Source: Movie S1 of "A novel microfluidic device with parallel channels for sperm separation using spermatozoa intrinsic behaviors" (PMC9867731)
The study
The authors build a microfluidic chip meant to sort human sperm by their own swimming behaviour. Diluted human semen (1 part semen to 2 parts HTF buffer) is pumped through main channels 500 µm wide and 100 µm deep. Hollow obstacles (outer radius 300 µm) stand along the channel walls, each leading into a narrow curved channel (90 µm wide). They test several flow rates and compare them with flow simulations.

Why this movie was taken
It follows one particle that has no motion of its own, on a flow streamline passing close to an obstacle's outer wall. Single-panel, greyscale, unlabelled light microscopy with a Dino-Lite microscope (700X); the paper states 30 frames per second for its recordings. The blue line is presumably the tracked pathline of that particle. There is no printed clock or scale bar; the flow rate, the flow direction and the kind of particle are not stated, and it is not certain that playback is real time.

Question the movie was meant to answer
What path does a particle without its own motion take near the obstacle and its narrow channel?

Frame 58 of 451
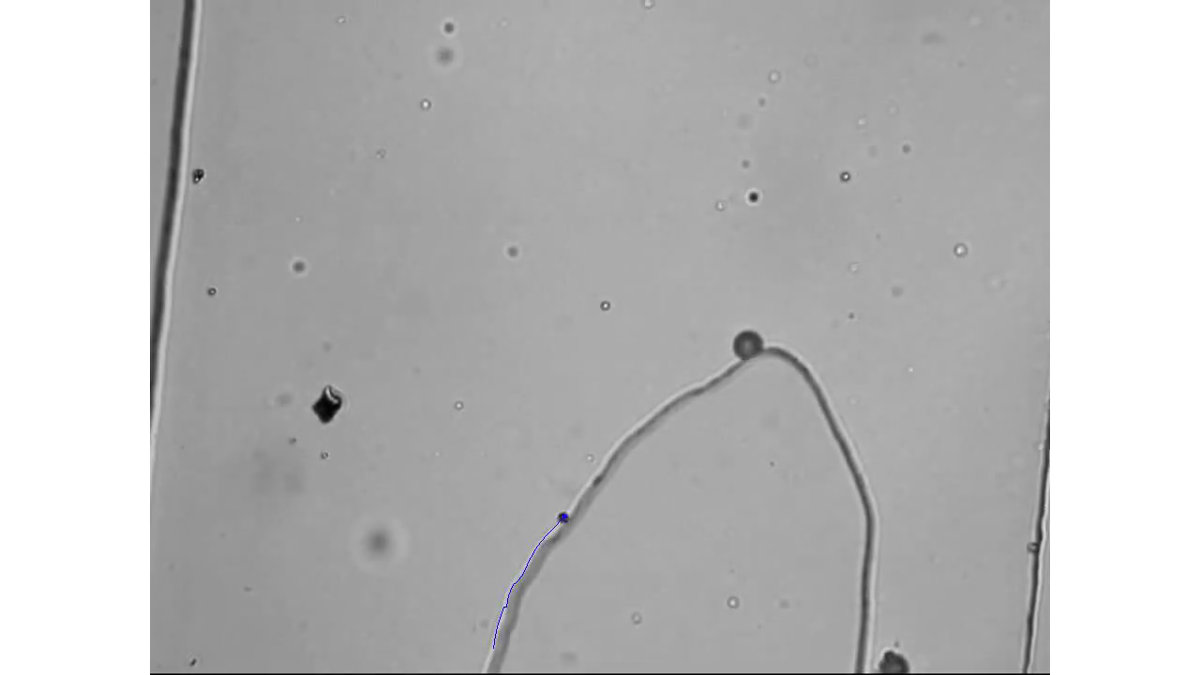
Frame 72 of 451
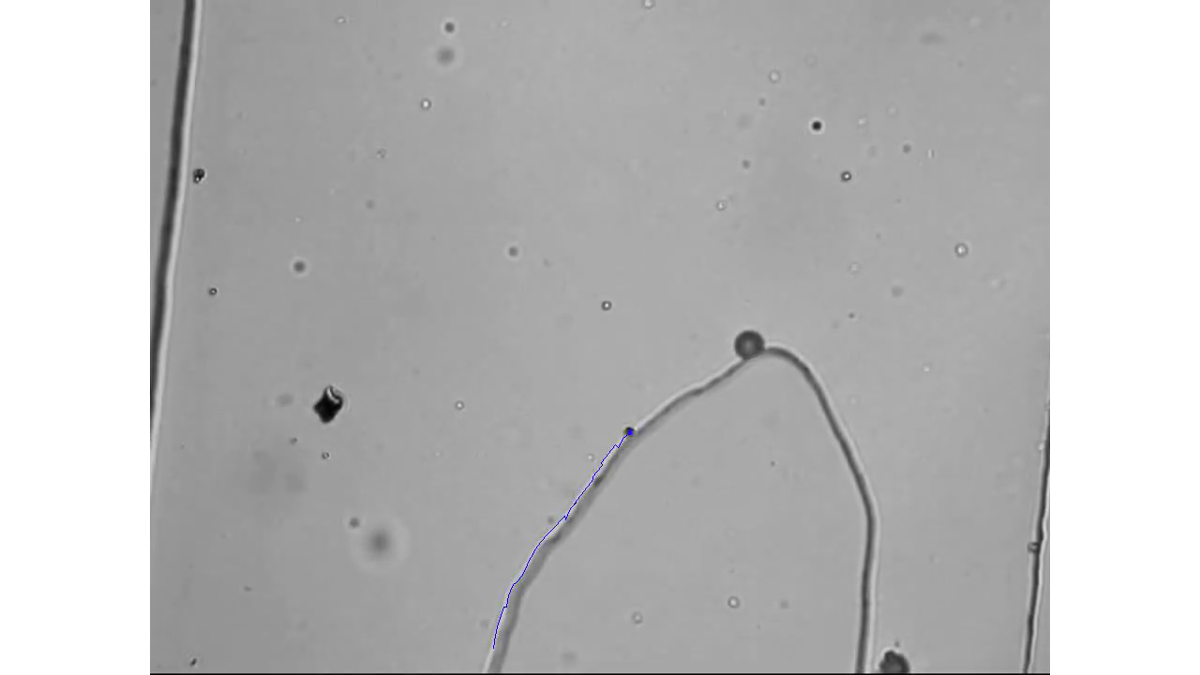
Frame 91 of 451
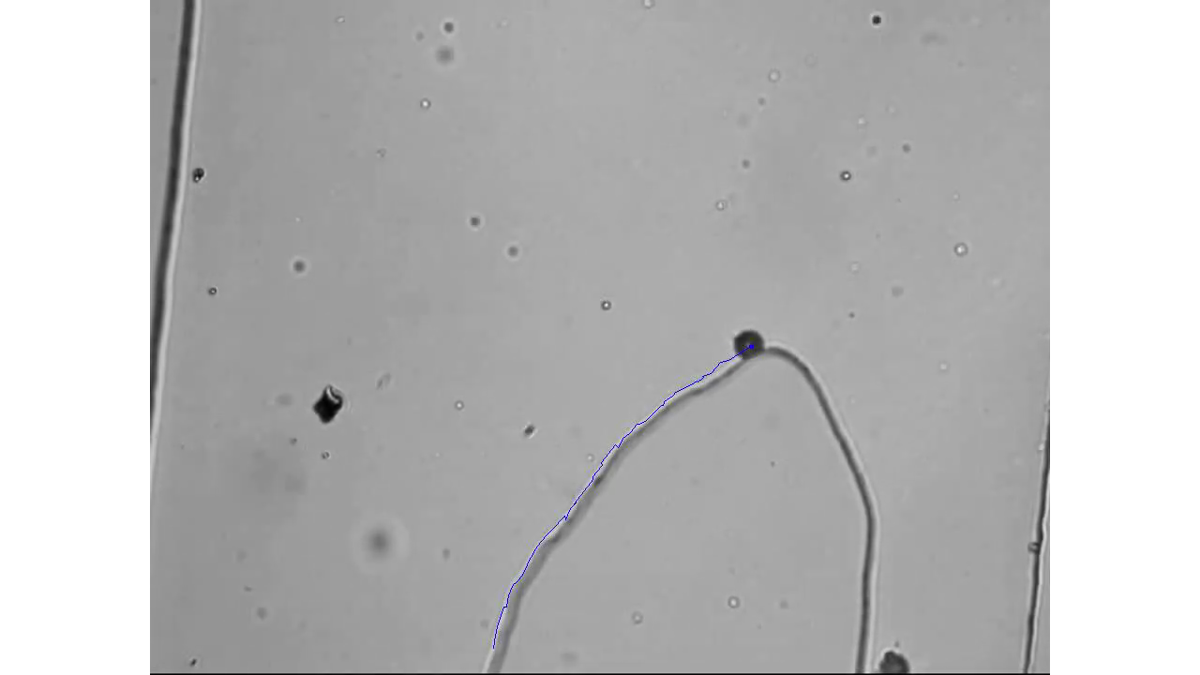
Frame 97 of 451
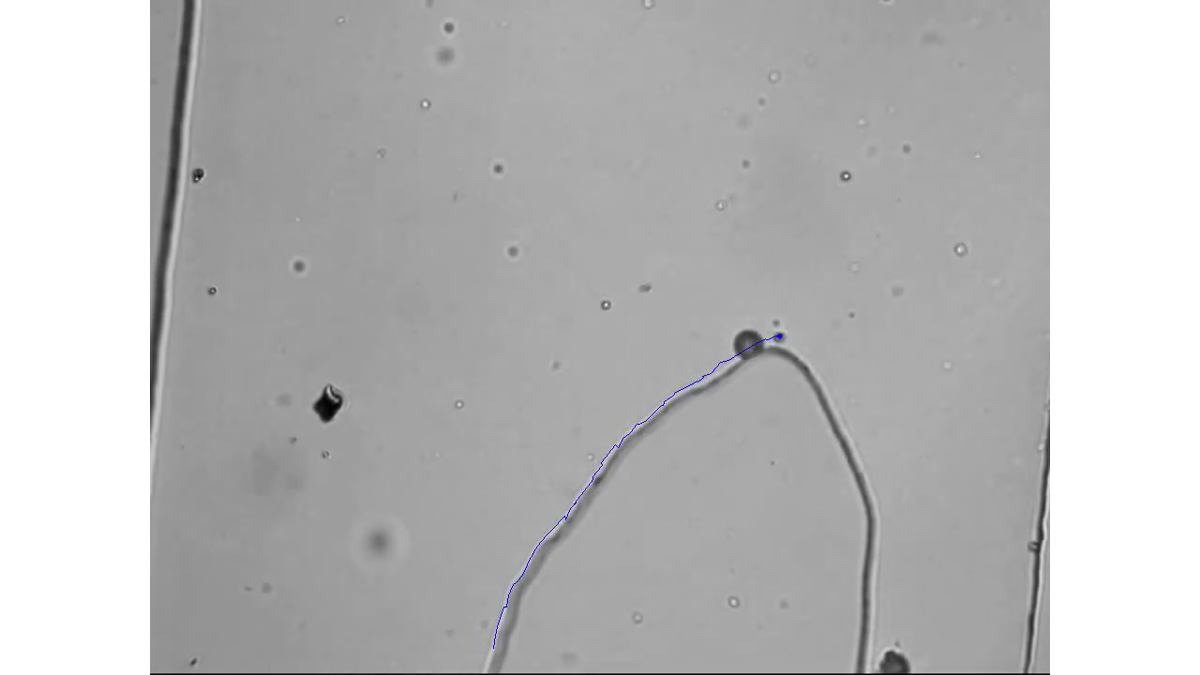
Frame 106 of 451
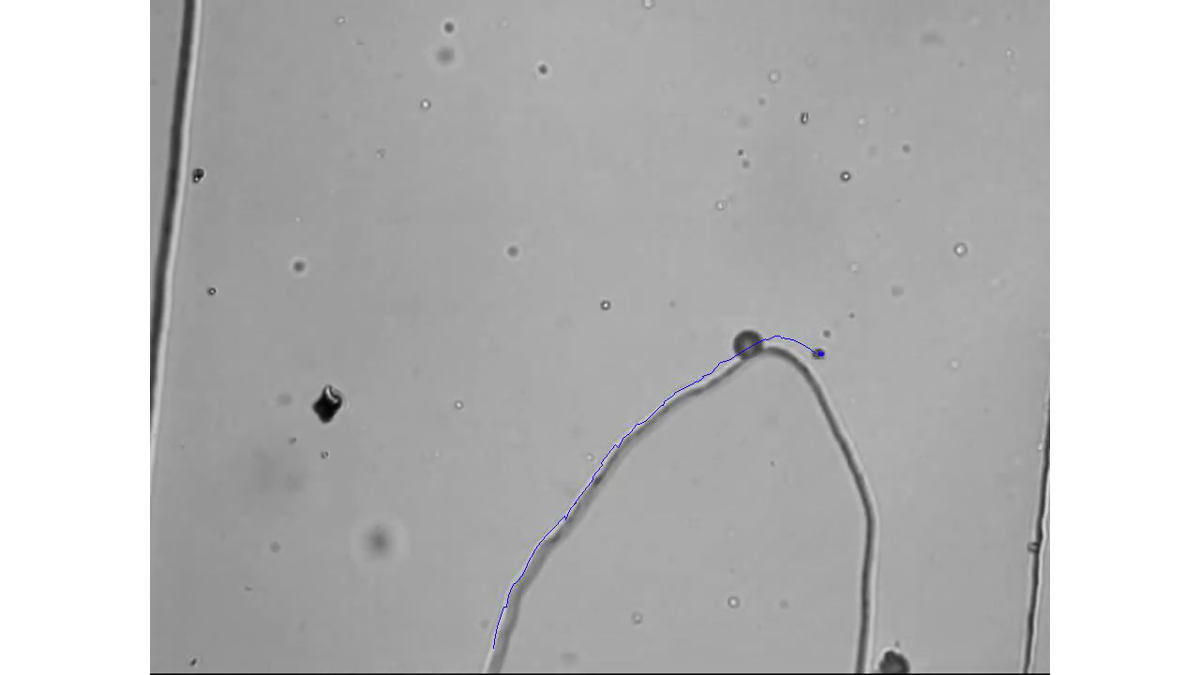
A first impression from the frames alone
A faint unannotated speck appears to make the dip-and-return arc before the tracked particle does. Seen: in the close-ups a small, faint bright speck creeps across the gap side from about frame 26. It levels off around frames 58-77 and curves back toward the main stream by frames 142-177. Its lowest point is slightly deeper than the companion's and much shallower than the tracked particle's. Inference: if this is one body, three passive tracers follow nested arcs, and the deeper the dip, the slower the crossing. The speck and the companion both complete the return that the tracked particle leaves unfinished, so the answer would no longer rest on one path. The notes do not mention this speck, and its identity between sampled frames is assumed.

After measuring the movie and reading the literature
Small specks also dip and drift back out
A faint unmarked speck really does dip toward the side channel and return to the main stream before the marked particle, much as a passively drifting body should, although why it crosses so slowly is not settled.

The chip is meant to let swimming sperm, but not drifting material, enter a narrow side channel. This movie marks one drifting bead that dips toward that channel and starts to come back. The first reader noticed a faint second speck that seemed to make the trip earlier.

First, what did not work. I could not measure whether the pump's flow was steady. A 3D slow-flow model of the imaged outline does not match main-stream and gap speeds with one scale: main-stream tracks need 10-34, the gap bodies at least 34-106. The companion and the speck also depart from the model's direction in opposite senses by about 4-5 degrees. So the model can support the shape of the paths, not the cause of their speeds.

The speck itself is real and is one body. It is found in 276 of 276 frames, about 25 times above the noise. In 141 random starts the tracker made one long track, which proved to be the drawn blue line and the marked bead's halo. The speck dips to its lowest point near frame 62, turns back and leaves at the right edge heading downstream. It was already there at frame 1, so the reader's frame range is too narrow.

Of three fully tracked bodies, the speck and the dark companion complete the return; the marked bead does not. Their arcs nest, with dips at y=357, 370 and 436. A fourth faint tracer is seen only going down. The predicted dips for the first two, 356-366 and 360-371 depending on depth, include what is seen. Passive drift past a sealed side channel is therefore enough for the paths, and nothing requires swimming.

The reader's second idea, the deeper the dip the slower the crossing, holds as an order for these three (102, 196, 318 frames). It is not a rule. Where their paths almost touch, the speck moves 2.6 times slower than the companion, so something other than position in the picture matters. The speck may ride near the floor or roof, where flow is slow; its bright centre is compatible with another focal plane. Size, or a flow that sped up between the passages, are not excluded. Part of the difference, about 1.4-1.5-fold relative to the model, remains while both are in view.

The paper already says the main thing: its supplement simulates passive particles washed past the mouth and says the marked bead enters the entrance to some extent and is washed away. It does not mention these extra arcs; its supplementary pictures could not be opened. The sperm movie of the same mouth is too crowded to test single arcs. The speck supports the authors' claim with two completed returns; it is not new biology or physics.

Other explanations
1. Several specks or compression noise: under 2%; 276 of 276 frames, and the single control hit is annotation. 
2. A slow swimmer: about 1-2%; the supplement describes this test as a bead suspension. 
3. Real drift across streamlines (sinking, lift, wall effects) in the speck or companion: about 8%; the opposite offsets would fit, but so would wall placement, depth and unsteady flow. Reynolds number 0.025 argues against inertial lift. 
4. Flow rate changing in time: plausible contributor, not excluded. A slow object near the far wall ran at 2.3-3.9 times a fixed model scale over frames 86-305, which could be time, height or model error. My attempt to read flow rate per epoch from main-stream specks failed because static spots dominated, and no steady tracer covers frames 1-86.
5. Height in the channel as cause of the slow crossing: about 40%; the speck's bright centre against dark centres is compatible but size or material could do the same.

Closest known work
Nearest: PMC9867731 (source, opened). Same device, same experiment and same claim, with simulated 5 and 15 um passive particles washed past the mouth. Left as new: two completed return arcs of unmarked bodies in its own movie, a supporting detail. 
PMC8443654 (opened at passages): similar side-pocket sperm device; streamlines expand toward pockets and dead sperm and debris are carried downstream; no individual bead arcs in the passages read. 
PMC9250523 (search abstract only, a check, not opened): dispersion in a microfluidic medium with dead-end pores; a lead, not a test.

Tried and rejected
Noise or several specks: rejected. Height read off from speed ratios: withdrawn, because the 3D model fails on absolute speed. Dip depth alone setting crossing time: not supported (2.6-fold speed difference at nearly the same place). A 2D model with the drag term set far too low (k=0.3): fits none of the three. Removing the stuck bead or moving the right wall by 10 px: speck and companion stay within about 7 degrees. Flow rate per epoch: could not be measured. S2 correlation at a 2-frame lag gave zeros from repeated frames; redone on distinct frames. The companion's track before frame 95 locked onto the static bump at the tip and was discarded.

